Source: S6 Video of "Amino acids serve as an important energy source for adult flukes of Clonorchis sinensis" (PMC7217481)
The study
The authors ask how adult Clonorchis sinensis, a liver fluke of the bile ducts, gets its energy. Adult flukes recovered from the bile ducts of experimentally infected rats are kept in culture (37°C, 5% CO2) in media with different nutrients, with or without MB05032, a compound designed to inhibit human fructose-1,6-bisphosphatase, an enzyme of gluconeogenesis.

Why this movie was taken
It is one of eight videos covering four media (high, low and no glucose DMEM, and 1 × Locke's), each with and without MB05032. This one shows whole flukes in DMEM without glucose plus 20 µM MB05032, filmed at day 5 of culture through a stereoscopic dissecting microscope. Single panel, several flukes in view. No stain or fluorescent marker is described, so the colours are not known to report anything. The matching still images are given as × 32; there is no scale bar or clock in the frames, and the frame interval is not stated.

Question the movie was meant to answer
What are the body shape and movement of the flukes under this condition?

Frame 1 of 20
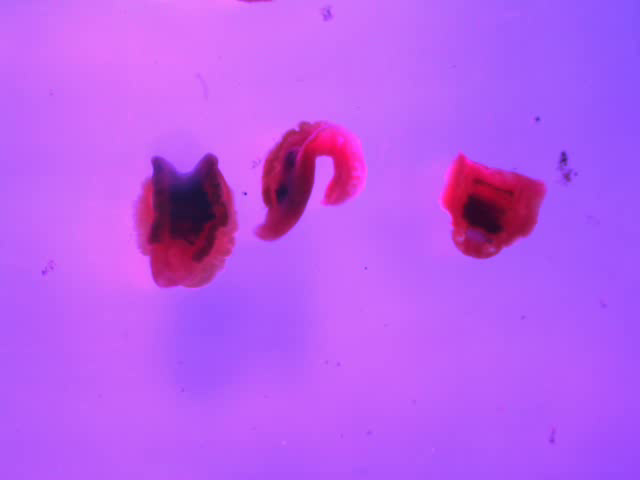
Adult *Clonorchis sinensis* is normally a flat, leaf-shaped fluke that holds on with two suckers and moves by stretching, shortening and bending. Layers of circular, longitudinal and diagonal muscle under a living syncytial tegument drive this, working against soft parenchyma. In the bile duct, flukes are known to take up glucose through tegument transporters and break it down anaerobically (PMC11253919), so muscle activity depends on carbohydrate supply. Here the medium offers no glucose, and MB05032 is meant to block fructose-1,6-bisphosphatase, a step needed to make glucose from other carbon sources. By day 5, muscle would have to run on remaining glycogen or other fuels, if the drug acts on the fluke enzyme as it does on the human one.

None of the three flukes fully in view is spread flat. One is bent into a hook with a ruffled margin along part of its body. Its neighbour looks doubled over: a half carrying the dark mass lies against a paler, ruffled half, so the two dark horns are probably the corners of the crease. The third is short and broad, with one end turned back over its body as a rounded lobe. This could be sustained muscle contraction, a passing phase of movement, or passive curling of a weakened body. The dark masses are probably egg-filled uterus, since flukes enter culture carrying tens of thousands of eggs (PMC3527588). One frame cannot show whether the flukes are alive and moving.

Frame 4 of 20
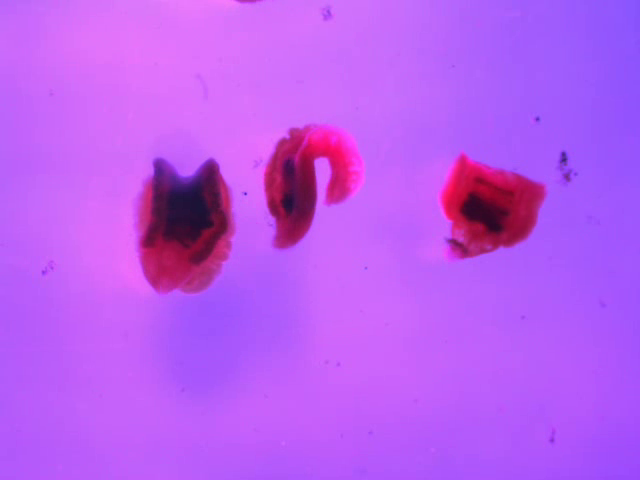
All three flukes are alive, and their muscles still work at day 5. The hooked fluke thins and stretches one end toward its neighbour until it reaches or overlaps it, then draws it back short and blunt. The neighbour pushes one end out to a point and partly withdraws it. The third fluke turns its end over and back more than once: a pale tip with ragged dark material swings out beside the body, folds back over it behind a rounded lobe, and swings out again. Thinning with lengthening fits circular muscle squeezing the parenchyma, and the return fits longitudinal muscle shortening it. These ends are probably anterior, because they lie next to the dark, probably egg-filled uterus, and because cultured adults are known to extend and retract the region between the two suckers (PMC7145267).

The rest of each body changes little: the hook, creases and ruffled margins persist. The neighbour's horned end, probably the crease of a doubled body, stays still. Activity is therefore local, and the folded posture could be held contraction or poor relaxation. Some ATP supply must remain, perhaps from glycogen or amino acids, but this clip cannot identify the fuel or show whether MB05032 has reduced movement.

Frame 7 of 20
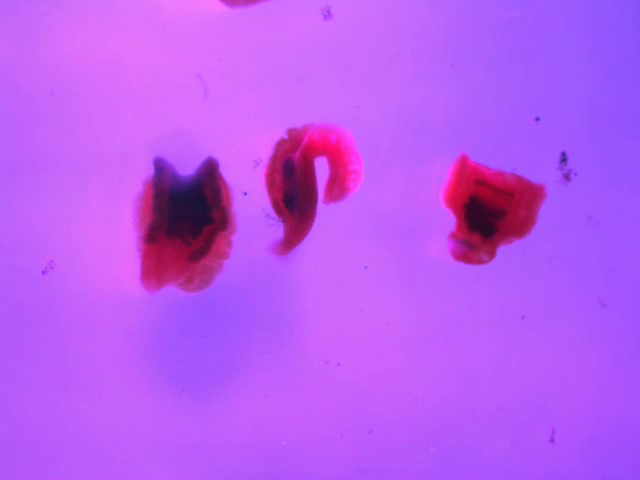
The flukes' muscles can still repeat a coordinated cycle. The hooked fluke again straightens its free end, stretches it thin and curls it to its neighbour's margin, then draws it back shorter. Lengthening fits circular muscle squeezing the parenchyma, while the sideways curl needs longitudinal muscle to shorten more on one side. This ordered return suggests that nerves still control the muscle, rather than random twitching, though the frame interval is unknown and no rate can be given.

The third fluke first pauses with its pale, ragged tip exposed, then turns the end over again. The rounded lobe now reaches further out than in its earlier turns, behind a narrowed waist. So this fold is repeatedly reversible, not fixed damage. Local circular contraction may push tissue into the lobe, or the end may simply roll over. The neighbour's pointed end blunts, re-points and blunts again.

The hook and the broad, folded mid-bodies persist, so movement remains concentrated at the ends, and no fluke travels or flattens out.

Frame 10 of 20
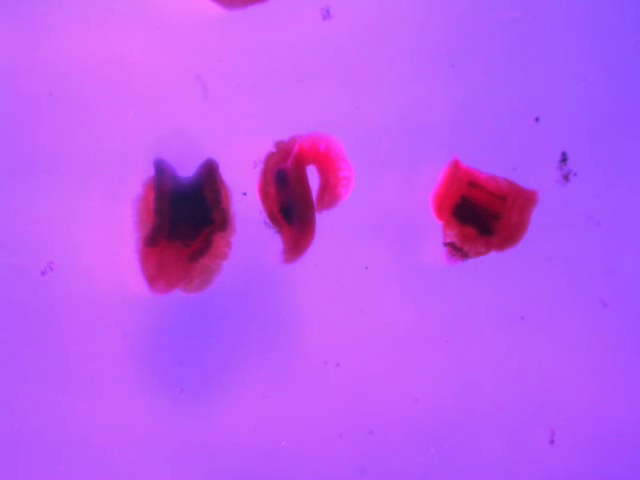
The third fluke pulls its swung-out lobe back in quickly, within one frame, and then holds it. Only a small pale tip with ragged dark material remains outside the fold. This supports a reversible, muscle-driven fold, probably longitudinal muscle shortening or re-curling the end. The dark material may be debris stuck to the tegument or something shed from the worm; it cannot be identified here.

The hooked fluke keeps its free end short and lets it straighten, so that it no longer leans toward the neighbour. Its other arm closes until it reaches the body, although the body beside it stays nearly the same width. The bend itself therefore tightens, probably by longitudinal contraction along its inside, so movement is not confined to the ends. The neighbour changes only the outline of its mobile end.

The hooked and third flukes then shift slightly the same way, probably passive drift in the medium rather than crawling. None relaxes into a flat leaf.

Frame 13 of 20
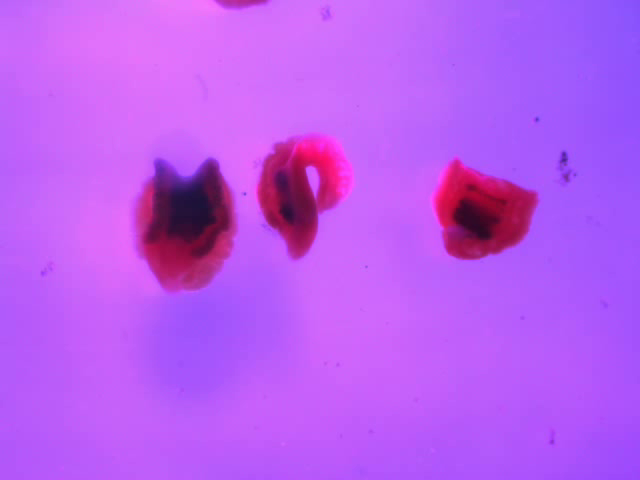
The hooked fluke runs through another extension and recoil, and this time its mid-body takes part. Its free end lengthens into a straight, tapered process pointing past its neighbour, stays extended into the next frame, then shortens to a blunt tip. As it extends, the mid-body narrows by about a fifth, the ruffled margin flattens and the lower dark mass moves toward the free end; on recoil the body widens and the mass returns. Circular muscle probably squeezes mid-body tissue and uterine contents forward, and longitudinal muscle then returns them. The hook opens as the body thins and touches again as it widens, while the bent arm barely moves. Body width therefore drives this reopening and closure, unlike the earlier closure, which came without widening.

The third fluke folds its tip over its body, swings it out and tucks it in again. The ragged dark material hides and reappears with the tip, so it is probably attached or part of the worm, not freely shed.

The neighbour reshapes its lower lobe into a point while its horned end stays still. All three thus remain active but folded.

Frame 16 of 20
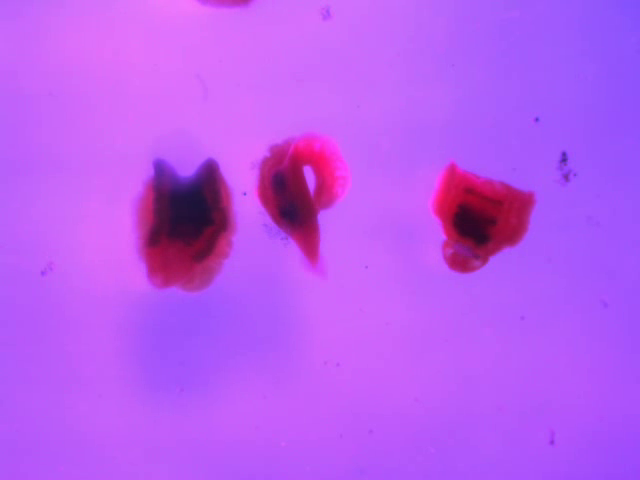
The hooked fluke can steer its free end to both sides, so longitudinal muscle on each flank can probably still shorten and relax in turn. The end lengthens into a thin process curling toward its neighbour and stays extended into the next frame. Within one further frame it swings to the other side as a straighter, tapered point, its blurred tip either still moving or out of focus. This reversal makes the earlier idea of reaching for the neighbour less likely; the sweep looks more like general searching, though no purpose can be shown.

The third fluke first draws its folded end in, then swings it out over two frames into a rounded lobe with a waist. The pale patch and dark line move with the lobe, supporting the view that they are attached to the worm.

The neighbour briefly pushes out one corner of its lower end, then rounds it off. Its horned end stays still, and no fluke unfolds: muscles remain active within a persistently folded posture.

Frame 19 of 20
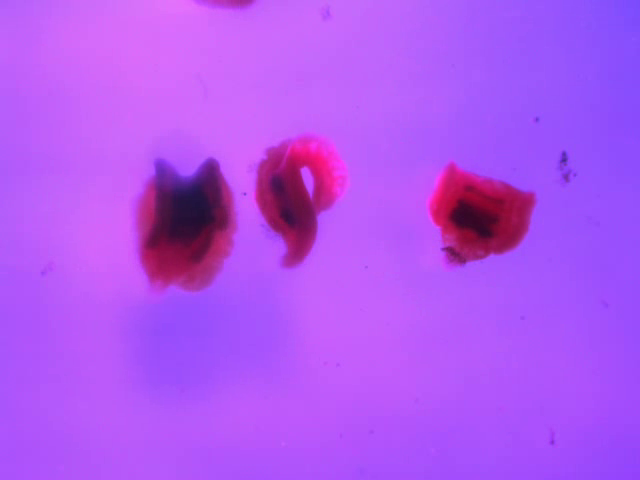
The hooked fluke completes two more shortenings with an extension between them, so its muscles have not visibly tired by the end of the clip. Its straight, tapered end recoils into a blunt tip bent toward its neighbour, then swings away as it thins into a longer process, with only the very tip still curled back, and finally shortens and bends toward the neighbour again. Most of the bend is therefore lost on lengthening and rebuilt on shortening. Longitudinal muscle on that flank probably relaxes while circular muscle lengthens the end, then contracts again. Frames this sparse could miss whole cycles, so they give no rate.

The third fluke withdraws its lobe within one frame and then holds it nearly still, exposing the ragged material again. This fast return followed by a pause repeats its earlier behaviour and fits active contraction better than passive drift. The neighbour pushes out a small pale tip at one lower corner while its horned end stays still.

All three flukes remain folded but active. This clip alone cannot attribute the posture to MB05032, lack of glucose or time in culture.

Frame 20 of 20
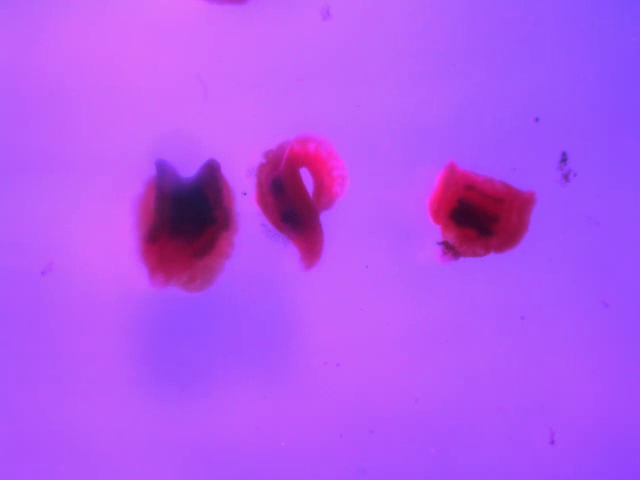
The hooked fluke releases the bend it rebuilt as it last shortened, so that bend was reversible muscle tone in the free end and not a fixed curl. Its blunt tip, turned toward the neighbour, swings away and becomes a straighter, tapered point with little change in reach. Longitudinal muscle on the bent flank probably relaxes while the opposite flank shortens. The lower dark internal mass looks broader, but the body around it keeps its width, so this is probably contents shifting or turning with the bend rather than the mid-body thickening. The main hook stays closed.

The neighbour draws in the small pale tip at its lower corner and its horned end stays still. The third fluke keeps its lobe tucked, with only a slight shift of the small tip carrying the ragged material.

The clip ends with live flukes at day 5 that bend, extend and recoil locally but never spread flat. Their muscles clearly still have usable ATP; its source, and any effect of MB05032, need comparison with the matched cultures.

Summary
Adult *Clonorchis sinensis* moves by squeezing soft parenchyma with circular, longitudinal and diagonal muscle, which needs ATP. Here the medium lacks glucose, and MB05032 should block glucose synthesis if it acts on the fluke enzyme. The frame interval is unknown, so times are frame numbers.

All three fully visible flukes begin folded or hooked (frame 1) and are clearly moving by frame 4. The hooked fluke repeatedly thins, extends and recoils its free end, bending it to either side (frames 3, 6, 14 and 16). Its hook tightens until the arm meets the body (frames 9 and 10), reopens as the mid-body thins (11 and 12), then touches again from frame 13 to the end. The third fluke repeatedly turns its end over its body and out again, with the lobe furthest out at frames 7 and 16. The neighbour, probably doubled over, reshapes only one lower lobe. Circular and longitudinal muscle probably act in turn under nerve control. No fluke flattens or crawls.

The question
The movie answers descriptively for these three flukes, but only partly for the condition. Their bodies are short, folded or hooked, and none becomes a flat leaf (frames 1 to 20). Movement is mostly local: extension, bending and recoil of the hooked fluke's free end, lobe turning in the third, and small changes in one lobe of the neighbour. These flukes therefore survive and keep usable ATP at day 5. In the matched video without MB05032 (S5), the two flukes that start fully in view stay open and leaf-shaped while extending a narrow anterior end, so the folded posture differs from that control. Ruffled margins do not distinguish the condition, because untreated flukes have them too. With MB05032 in low glucose (S4), most flukes are also open, so the drug alone need not cause folding. With so few flukes per video and no frame intervals, neither cause nor speed can be settled.

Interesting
1. Mobile ends share a body with persistent folds. Part of this may be normal: in trematodes the region in front of the ventral sucker is the locomotory one, and the region behind is usually only faintly contractile (PMC4571110). That does not explain why the bodies are folded when the S5 flukes are flat. Held contraction, failed relaxation or regional damage remain possible. A muscle relaxant, such as high magnesium, should unfold contracted tissue but not damaged tissue; restoring glucose would test fuel dependence.

2. The hook closes in two ways. From frame 1 to frame 9 the bend tightens at nearly constant body width, which fits rising longitudinal tone. Between frames 10 and 13 it opens and closes again as the mid-body thins by about a fifth and recovers. Confidence in the pattern is good, but the muscle causes are inferred. Tracking width and curvature at a known frame rate would separate them, and local nerve cuts could test independent control.

3. Ragged dark material hides and reappears with the third fluke's tip (visible in frames 2, 4 to 6, 8 to 10, 12 and 17 to 20). It is probably attached, and could be eggs, regurgitated gut contents, damaged tegument or debris. Cultured adults are known to shed many eggs (PMC3527588) and to regurgitate bile (PMC7145267). A similar dark tuft sits on the narrow end of a fluke in the high-glucose plus MB05032 video (S2), so it may not be specific to glucose lack. Higher magnification and histology could settle its identity.

